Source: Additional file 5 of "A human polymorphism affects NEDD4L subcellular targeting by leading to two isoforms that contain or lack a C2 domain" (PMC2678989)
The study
The authors use live confocal imaging of A6 cells (Xenopus laevis kidney epithelial line) to compare forms of the ubiquitin ligase NEDD4L with and without a C2 domain (a calcium-dependent lipid-binding domain), and to ask how NEDD4L relates to the traffic of its substrate, the epithelial sodium channel ENaC.

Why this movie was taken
It tests a catalytic mutant. The cells stably express the β subunit of ENaC tagged with EGFP (green). They were transiently transfected with C2-containing NEDD4L tagged with mCherry (red), in which the catalytic cysteine 943 of the HECT domain is changed to alanine (C943A) to remove ligase activity. Blue is Hoechst 33342 (nuclei). Cells were in medium with 1.97 mM calcium, and 10 µM ionomycin was added to raise intracellular calcium; imaging began immediately. Single panel, single confocal plane, 60× oil objective, 27°C, one frame every 10 s; the printed clock runs from 0 to 240 s. No scale bar is stated for the movie.

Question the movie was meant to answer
After ionomycin, does the distribution of the mutant NEDD4L or of β-ENaC change, and if so when and where?

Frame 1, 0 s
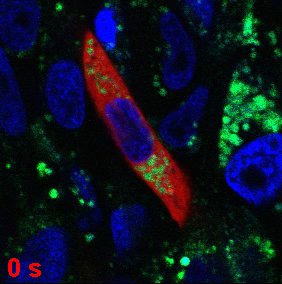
In kidney epithelia, ENaC carries sodium in across the apical membrane, and NEDD4L limits how many channels stay there. Its WW domains bind PY motifs on the channel subunits, and its HECT domain passes ubiquitin through a catalytic cysteine onto the channel, marking it for endocytosis and degradation. The C2 domain can add calcium control by docking the ligase on membrane phospholipids when calcium rises. With C943A the enzyme should lose catalysis but keep its C2 and WW domains, so ionomycin asks whether calcium can still relocate it, and whether β-ENaC moves too.

At the start NEDD4L looks cytosolic, as expected if calcium is still low: in the one clearly expressing cell, a spindle-shaped one, it fills the space between organelles, is largely kept out of the nucleus, and forms no bright rim at the cell edge. β-ENaC sits mostly in vesicles, clustered on both sides of that nucleus, with no obvious plasma-membrane outline. The larger vesicles show as gaps in the ligase signal, so the mutant is not collected on them at rest. They are probably endosomal, lysosomal or biosynthetic, but no marker separates them. Neighbours without detectable mutant also hold β-ENaC vesicles, one of them densely packed beside its nucleus, so this vesicular pool does not depend on the mutant. They provide an internal comparison for any channel response.

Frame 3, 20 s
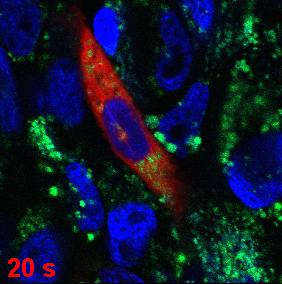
The mutant NEDD4L has not been recruited to the plasma membrane by 20 s: it still fills the cytoplasm of the expressing cell, with no bright rim. Nothing moves appreciably in the first 10 s. Then every cell in the field changes at once, nuclei included, so the confocal plane has most likely shifted to another level of the cells, and the apparent gains and losses of β-ENaC vesicles cannot be read as traffic. Neighbours without detectable mutant show this too: the packed vesicle cluster beside the large nucleus thins, while vesicles appear beside other nuclei.

Within the expressing cell's nucleus, a thin line and a small spot of NEDD4L, with some β-ENaC signal, have come into view. These probably mark cytoplasm and vesicles in a fold of the nuclear envelope, rather than ligase entering the nucleus. Calcium itself is not reported here, so the lack of a rim may mean only that it has not yet risen enough for C2 docking.

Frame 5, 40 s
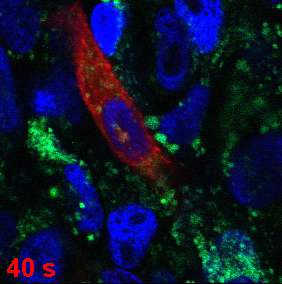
The mutant NEDD4L is now starting to leave the cytosol for the cell edge. By 40 s, the expressing cell has a thin, uneven NEDD4L rim along both flanks and short bright streaks near its lower end, while the cytoplasm between them has dimmed. The first hints of an edge appear at 30 s, but the focal plane shifts again just before then. From 30 to 40 s the nuclei barely change, so the sharpening over those 10 s is probably real redistribution. The likely cause is rising calcium letting the C2 domain bind acidic phospholipids of the plasma membrane. If so, docking does not need the catalytic cysteine. The streaks may be membrane folds cut obliquely.

β-ENaC shows no matching move: its vesicles keep their arrangement from 30 to 40 s in expressing and neighbouring cells alike, and the earlier differences follow the focus shift. The NEDD4L spot within the nuclear outline persists, consistent with a nuclear fold.

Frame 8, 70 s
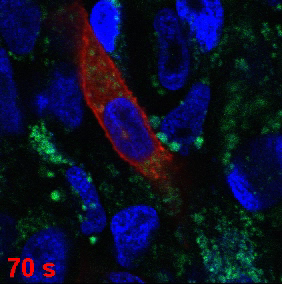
The mutant NEDD4L edge becomes more distinct. Between 40 and 70 s its patchy rim turns into a sharper, nearly continuous line along both flanks of the expressing cell, building gradually rather than in one jump. The contrast comes from the cytosol dimming faster than the edge: along one flank the edge goes from about 1.2 to 1.45 times the cytoplasm beside it, while the other flank, already ahead at 40 s, holds at 1.3 to 1.4. Much of the ligase still fills the cytoplasm, so recruitment is only partial. This fits calcium-loaded C2 domains docking on the inner leaflet of the plasma membrane, with the catalytic cysteine dispensable for that step. The cell's total signal also falls by about 16%, so bleaching or focal drift takes part of the cytosolic loss. The plane is drifting, as the changing nuclear profiles of neighbours show, and could sharpen the edge by cutting the side membranes more squarely.

β-ENaC forms no matching rim. Its vesicles fade near the lower end of the expressing cell, but the packed cluster in a neighbour without detectable mutant thins too, so drift or bleaching explains this better than mutant-driven traffic. The NEDD4L spot within the nuclear outline shrinks as the plane moves, which favours a nuclear fold over ligase entering the nucleus.

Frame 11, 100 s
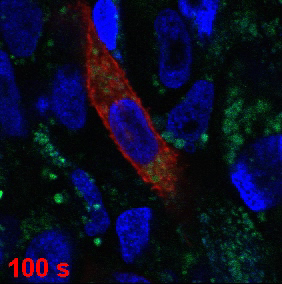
The mutant NEDD4L holds its place at the plasma membrane, and recruitment there has reached a plateau. Between 70 and 100 s the edge stays at about 1.3 to 1.5 times the neighbouring cytoplasm along both flanks, one flank strengthening slightly and the other easing by 100 s, while the cell's total signal falls only about 3%. At 80 to 90 s the plane is close to that of 20 s, judged by the nuclei across the field, yet the cell edge that had no rim then has a clear one now. That makes true relocation more likely than a focal effect. A sustained rim fits calcium staying high under ionomycin, although calcium is not measured here. The rim has a finely toothed outline, and short streaks mark the lower end, probably membrane folds or small protrusions coated with ligase.

β-ENaC still does not join the rim. In neighbours without detectable mutant, the packed cluster thins further while vesicles beside the large nucleus brighten. Nuclear profiles change too, so continuing focal drift explains these opposite changes better than traffic. The NEDD4L spot within the nuclear outline has faded to a faint streak, as a fold leaving the plane would.

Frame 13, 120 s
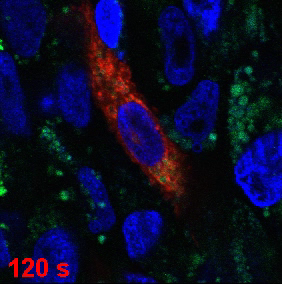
The mutant NEDD4L now gathers inside the cell as bright patches around the β-ENaC vesicles. At 110 s the rim softens on both flanks as patches appear above the nucleus. By 120 s they dominate, some curving around dark or β-ENaC-containing vesicles, and a line of ligase follows one side of the nucleus. The vesicle regions, ligase-poor at the start, now carry more ligase than the cytoplasm away from them. The likely reading is that C2-bearing ligase is docking on internal membranes while calcium stays high. In the study's companion movie of NEDD4L without this mutation, similar perinuclear patches form within about a minute of ionomycin while the nucleus stays in section, so such patches need neither the mutation nor a large focal jump.

Focus still limits the timing and the fate of the rim. The large neighbouring nucleus, partly cut before, now shows a full profile, so the plane did shift. The expressing cell's own nucleus remains cut near its full size, which argues against the plane merely grazing the cell's upper or lower surface. Loss of ligase from the plasma membrane cannot be concluded.

β-ENaC still forms no rim. Beside the large nucleus its vesicles resolve into rounder bodies while the packed cluster thins, again in cells without detectable mutant and explained by the shift.

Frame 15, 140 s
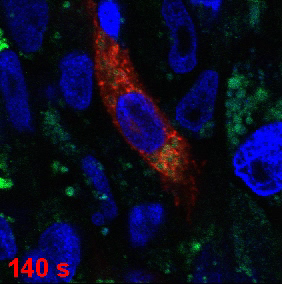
The mutant NEDD4L is held on internal membranes as well as at parts of the plasma membrane. Little changes up to 130 s, apart from a few brighter NEDD4L spots above the nucleus. The patches persist at 140 s, and below the nucleus ligase surrounds β-ENaC vesicles. These regions are brighter than the cytoplasm away from vesicles, so cytosol squeezed between vesicles cannot account for them. The plane has also come back close to that of 0 s, judged by the nuclei, where the vesicles were ligase-poor gaps. The reversal therefore supports real redistribution toward membranes on or beside the β-ENaC vesicles.

The expressing cell's lower end shows a thin, ligase-edged extension with short streaks and small projections, resembling the membrane folds seen earlier. The field shifts and neighbouring nuclei change profile at the same step, one losing a small bleb from view, so focal drift probably exposed this region rather than the cell extending it in 10 s. It argues against wholesale transfer of ligase from plasma membrane to internal membranes.

β-ENaC itself stays vesicular, with no rim. NEDD4L within the nuclear outline is again a thin streak, consistent with a fold.

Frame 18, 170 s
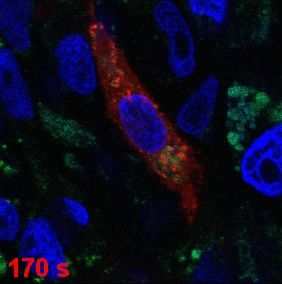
The mutant NEDD4L remains divided between cell edge, cytosol and internal membranes, with no clear new relocation. Between 140 and 150 s, many of the patches above the nucleus give way to smoother, dimmer ligase as a bright neighbouring nucleus at the cell's upper end drops out of the plane, so some had been confined to the earlier level. Others remain: ring-like ligase around vesicles above the nucleus stays recognisable from 150 to 170 s, as do bright spots at the upper tip and between the β-ENaC vesicles below it. Over that time the nucleus stays cut near its full size. Rings in this position fit ligase held on internal membranes better than folds of the cell surface. At the flanks the continuous rim is no longer resolved, leaving beads along parts of the edge, while the lower extension looks filled with ligase, either its cytoplasm or its membrane cut face-on.

β-ENaC still forms no rim. Its vesicles beside the large nucleus resolve into distinct round bodies, but other neighbouring nuclei vanish or change profile too, so continued focal drift explains this better than fusion or traffic. The streak within the expressing cell's nucleus is gone, again fitting a fold leaving the plane.

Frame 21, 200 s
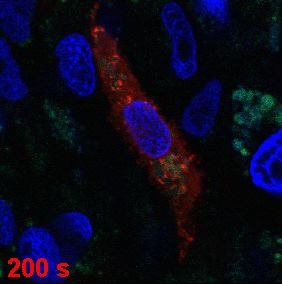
The mutant NEDD4L begins to lose its exclusion from the nucleus. Between 170 and 200 s its nuclear signal rises by about a third while the surrounding cytoplasm dims, taking the nucleus from about 0.3 to nearly 0.5 of the cytoplasmic level. The expressing cell's nucleus stays crisp and only slightly smaller, so out-of-plane cytoplasm is unlikely to explain all of it. The rise is even rather than a line or spot, unlike the earlier fold. In the companion movie of NEDD4L without this mutation, a similar rise occurs with the nucleus steadily in section, so this is probably ligase entering the nucleus late in the ionomycin response. Weaker nuclear export or leakier nuclear pores are possible causes that nothing here reports.

Below the nucleus, NEDD4L persists as short streaks between the β-ENaC vesicles, consistent with continued binding to internal membranes. The flanks become fuzzy, with fine ligase-bearing projections, probably sloping, folded plasma membrane cut obliquely. The lower extension lengthens by nearly half a nuclear length in 30 s, implausibly fast for protrusion, and neighbouring nuclei change profile throughout, so continued focal drift is the likelier cause.

β-ENaC still forms no rim. Beside the large nucleus its round bodies keep their general arrangement while some lower ones dim, without sign of directed traffic.

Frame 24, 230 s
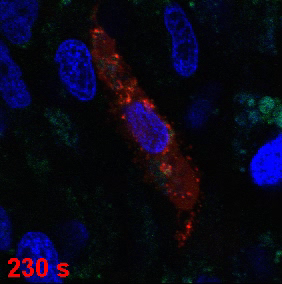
The mutant NEDD4L now appears as discrete spots along the edge and clumps around the nucleus of the expressing cell, with smooth, dimmer ligase still in the cytoplasm. Its nuclear signal keeps rising, to about two thirds of the cytoplasmic level by 230 s. Ligase entry probably continues, but the expressing cell's nucleus now shrinks and loses its crisp rim, so cytoplasm above or below a nuclear cap must add to it.

The edge spots emerge step by step from 210 to 230 s, some just outside the main cytoplasm, and the lower extension breaks up into beads. They are probably ligase-coated microvilli, folds or fine processes cut across, although ionomycin-induced membrane vesiculation could look similar. The large neighbouring nucleus loses its dark interior regions and another nearly vanishes, so the plane is still moving and the beading need not mean retraction.

Below the nucleus, most NEDD4L streaks fade together with the β-ENaC vesicles, leaving one ligase ring around a little β-ENaC signal. That fits ligase on or beside internal vesicles.

β-ENaC gains no rim; its losses, also seen beside the large nucleus, follow the drift and probably bleaching.

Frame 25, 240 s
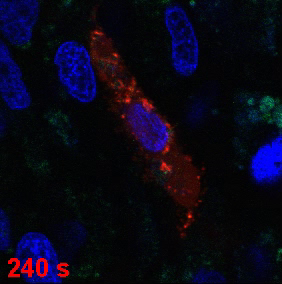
The mutant NEDD4L ends the movie spread among cell edge, perinuclear clumps, cytosol and nucleus, with no new relocation from 230 to 240 s. Its edge spots persist but change pattern, and the lower beads thin out and sit nearer the cell body. Neighbouring nuclei change profile again, the large one regaining a dark region, so drift explains this better than retraction. Below the nucleus, the ligase ring becomes a compact patch with β-ENaC beside it, so whether ligase coats that vesicle or a neighbouring membrane stays open. The nuclear signal reaches about three quarters of the cytoplasmic level, though the nucleus is now cut near its cap.

Overall, the mutant first moves partly to the plasma membrane, beginning around 30 to 40 s and clearest by 70 to 100 s. It then gathers on internal membranes near the β-ENaC vesicles from 110 to 120 s and enters the nucleus late, from about 170 s. Companion movies of NEDD4L without this mutation show the same kinds of change. This fits calcium-dependent C2 docking that does not need cysteine 943, though this is one cell and calcium was not measured. β-ENaC remains vesicular, with no detectable shift to the membrane; drift would hide subtler traffic.

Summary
In kidney epithelia, NEDD4L limits sodium uptake by binding ENaC and ubiquitinating it for removal. Its C2 domain can dock the ligase on membrane phospholipids when calcium rises. The C943A mutation should remove catalysis while leaving docking intact.

At 0 s, mutant NEDD4L fills the cytosol of the one clearly expressing cell, leaves β-ENaC vesicles as gaps, is largely excluded from the nucleus and has no membrane rim. The rim begins at about 30–40 s and becomes nearly continuous along both flanks by 70–100 s, while some ligase stays cytosolic. From 110–120 s, ligase gathers in patches on or beside the β-ENaC vesicles, probably on internal membranes. From about 170 s it loses its nuclear exclusion, and by 210–240 s it also forms spots along the edge and clumps around the nucleus. This fits calcium-dependent C2 docking, although calcium was not measured and the focal plane drifts throughout.

β-ENaC stays vesicular in expressing and neighbouring cells. Its vesicles fade or reappear as neighbouring nuclei change profile, so those changes cannot be read as traffic.

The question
Mutant NEDD4L does change distribution. It is diffuse at 0–20 s, forms an edge at 30–40 s and a clear rim at 70–100 s. Two comparisons make focus an unlikely cause: nuclei barely change from 30 to 40 s while the rim sharpens, and at 80–90 s the plane nearly matches 20 s, when there was no rim. The internal pool also looks real: near 140 s the plane is close to that of 0 s, yet vesicle regions have gone from ligase-poor to ligase-rich. Relocation therefore does not appear to need cysteine 943. In other work, a catalytically inactive Nedd4L was likewise still recruited to membrane tubules (PMC11612235). Whether the flank rim truly weakens after 110 s is not settled, because of drift.

β-ENaC shows no detectable move to the membrane in any frame. Drift, bleaching and bright vesicles could hide small changes. The companion movies of NEDD4L without this mutation show edge recruitment, perinuclear clumps and a late nuclear rise too, so the mutation changes nothing obvious. One cell per movie, different timing and drift, and no vehicle control mean a subtler effect of lost catalysis cannot be judged.

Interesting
1. NEDD4L enters the nucleus late: its nuclear level goes from about 0.2 of the cytoplasmic level at 110–140 s to nearly 0.5 at 200 s and 0.75 at 240 s. Companion movies without the mutation show the same trend, one with the nucleus steadily in section, so it does not depend on lost catalysis. Weaker nuclear export or leakier pores could explain it. Confidence is moderate, and lower after 210 s, when the nucleus is cut near its cap. Z-stacks, an inert cytosolic fluorescent protein of similar size and an export inhibitor would separate these.

2. Many β-ENaC vesicles also carry signal in the Hoechst channel, including in cells without detectable mutant. Relative to EGFP it becomes stronger as EGFP fades, which argues against simple EGFP bleed-through. Hoechst is a weak base, so they may be acidic late endosomes or lysosomes; autofluorescence is possible. The overlap is fairly clear, its meaning uncertain. Unstained controls, LysoTracker or LAMP1, and bafilomycin would test it.

3. Some neighbouring nuclei have small separate bodies or ring-like blebs beside them (20–140 s), possibly micronuclei or lobes from chromosome instability in this line. Confidence is low to moderate, since one plane can cut a lobe into pieces. Z-stacks with lamin staining before and after ionomycin would tell whether they are separate and pre-existing.

